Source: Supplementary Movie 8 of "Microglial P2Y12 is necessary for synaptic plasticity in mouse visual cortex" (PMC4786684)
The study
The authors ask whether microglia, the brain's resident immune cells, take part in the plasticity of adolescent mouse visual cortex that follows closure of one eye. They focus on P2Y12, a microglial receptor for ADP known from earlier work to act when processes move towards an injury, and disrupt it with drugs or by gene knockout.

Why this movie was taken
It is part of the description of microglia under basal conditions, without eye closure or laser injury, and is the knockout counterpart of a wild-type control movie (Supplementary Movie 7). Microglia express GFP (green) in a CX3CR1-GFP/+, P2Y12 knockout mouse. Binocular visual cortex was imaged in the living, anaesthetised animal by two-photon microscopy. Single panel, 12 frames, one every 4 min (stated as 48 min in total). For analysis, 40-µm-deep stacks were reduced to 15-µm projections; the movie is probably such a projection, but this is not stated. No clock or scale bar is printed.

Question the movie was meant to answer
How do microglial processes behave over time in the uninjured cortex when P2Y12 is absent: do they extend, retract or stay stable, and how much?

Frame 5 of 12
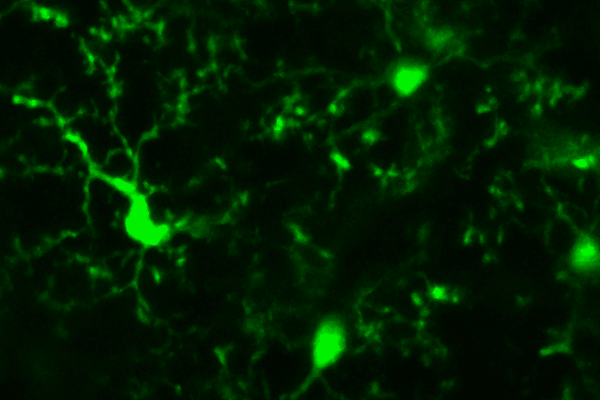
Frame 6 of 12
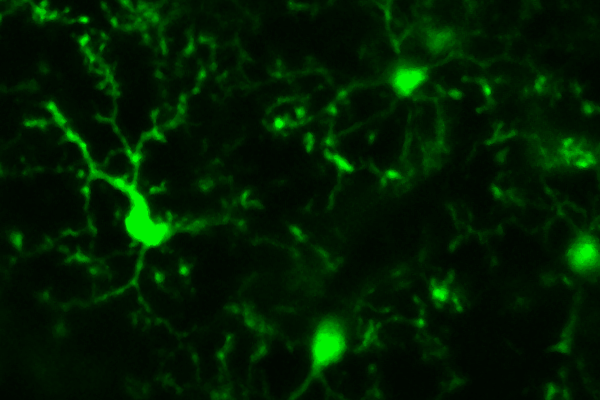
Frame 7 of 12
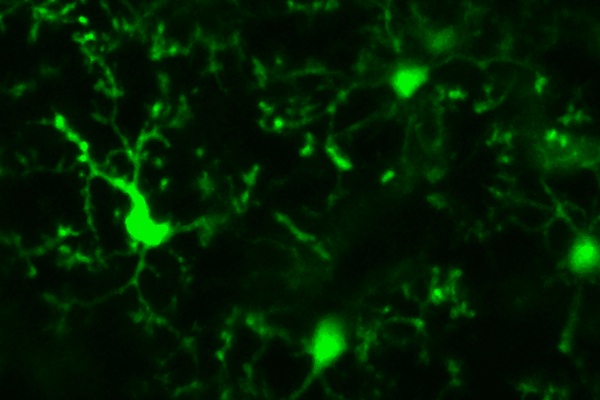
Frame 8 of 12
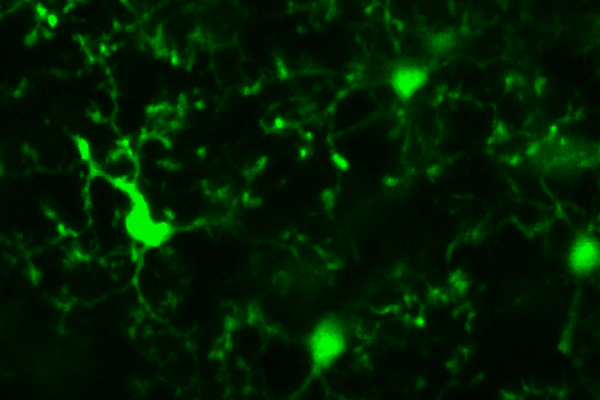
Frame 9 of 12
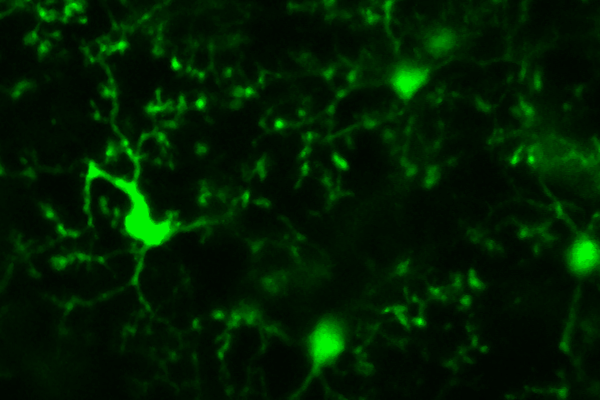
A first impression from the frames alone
A major branch is withdrawn stepwise to its fork, and outgrowth resumes from that fork. Frames show a long primary branch shortening over several intervals (5-9). It beads at 7, becomes a stout bulb at 8 and ends as a peak at the fork at 9. A slender arm then rises there at 10, and a knobbly arm stands there at 12. The soma, trunk and fork hold position, so the movie's slow depth change is a poor explanation for the whole sequence. Resting surveillance is usually described as fine-tip turnover on stable primary branches; here a large limb is dismantled and its site reused without injury or P2Y12. Inference: the fork may retain cytoskeleton or membrane machinery that stops dismantling and permits restart.

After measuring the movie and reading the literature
Resting microglia can withdraw whole branches, with swollen tips
In the uninjured brain one resting immune cell pulled a thick branch back to the point where it joined its neighbour and then put out short new growth there, but cells without the gene knockout in the same study do nearly the same thing and one such case is marked in a figure of the paper.

The fork claim cannot be tested properly here. It needs unprojected stacks, many cells and a chance model, and the small count available is against it: 3 of 6 withdrawals ended at a fork or node.

What is seen is one clear event. A resting microglial cell lacking P2Y12, in uninjured visual cortex, withdrew a major branch. The limb beyond the fork measured 126, 91, 76, 46 and at most 16 pixels in frames 5 to 9. Its end became a bright club and then a point on the fork. The tip moved inwards in a fairly steady way, so 'stepwise' mostly reflects 4-minute sampling. Trunk and fork moved half a pixel or less, and the outer part emptied before the inner part. A sinking focal plane would hardly give a bright tip travelling along one limb, though a small depth contribution remains possible. In frames 10 to 12 short growth stood at the fork: an arm, a thinly attached knob, then a knobbly arm. It was modest and unsteady.

The behaviour is not special to this cell. In Movie 1, non-deprived, one club moved from 73 to 6 pixels from its fork in frames 3 to 8; another moved from 117 to 24 pixels and halted short. In Movie 2, by eye, a thick branch withdrew to a node and processes later occupied its course, while two left processes ran into the soma. I saw no clear cases in Movies 7, 9 or 3, which resolve thick limbs less well.

The source paper already shows the main point. Figure 2c is the Movie 1 cell, and its retraction arrow marks that left branch. Figure 6 reports no difference between knockout and wild type, using pooled pixels that do not follow limbs. Supplementary Figure 5 traces knockout processes changing over 45 minutes. Blocking P2Y12 leaves surveillance unchanged elsewhere, and a review treats large-process motility as a measured category.

Evidence against a special role for forks: half the events ended elsewhere, and the main limb passed smaller forks without a visible halt. A wholly withdrawn limb must also end at its junction. Evidence against a simple picture of loss: the sister arm brightened from 143 to 208 at frame 9 and a lateral loop from 78 to 235, so local redistribution is not excluded. Cause and cytoskeletal mechanism are untested. My searches found no report on forks as stop-and-restart sites, but they were few. This is a clean example of a known behaviour; the fork idea has about a 7% chance.

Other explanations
(1) Slow depth change or the branch leaving the projected slab as the whole cause: about 5%. For: two other objects fade or change and no stacks exist to test it; it may explain the gap at frame 11. Against: a bright tip travelling along one branch, with trunk and fork fixed. (2) Fork machinery stops retraction and permits restart: about 7%, untested. For: main branch and Movie 2 lower branch (withdrawn in frames 1-4 to a node, processes along its course in frames 5-8). Against: 3 of 6 events end elsewhere; distal forks passed. (3) P2Y12 loss or photodamage as cause: about 3-5%. Against: same behaviour in Movie 1, no WT/KO difference in pooled indices; photodamage is not directly tested. (4) Withdrawn material feeds the sister arm: its box rises 143 to 208 at frame 9, which fits, but it ranged 61-148 before and the lost signal is far larger; weak.

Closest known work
Nearest: PMC4786684 (source, opened): Fig. 2c marks a large-branch retraction in a cell of the non-knockout series; same behaviour, without comment on forks. PMC7982483 (review, opened at passages): large-process motility reported separately from filopodia, and bulbous tips and retraction described; nothing on forks in the passages. PMC5783715 (opened at passages): surveillance continues when P2Y12 is blocked; no single-branch fate. PMC10746140 (opened at passages): endpoint speed and branch-point number; not where retractions end. PMC13137944 and PMC10562429 (abstracts only): microglial microtubules, Golgi outposts in the first; an untested lead. Left as new: one P2Y12-knockout example followed to its fork with regrowth there. Six literature searches found no fork stop-and-restart report, which is a limited search.

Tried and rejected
Drift and duplicated frames: rejected. Depth change as sole cause: disfavoured, not excluded. Transfer of signal to trunk or sister arm: trunk does not rise; sister arm does, inconclusively. Continuous-length readings on the Movie 1 left and Movie 2 kymographs failed (about 26-29 px in most frames of Movie 1 left), so peak position was used for Movie 1. Peak tracking failed for Movie 2's left process (pinned at the box edge) and for its lower branch after frame 3, so those endings and regrowth rest on sight. Events were picked by eye, so 3 of 6 is not a rate.

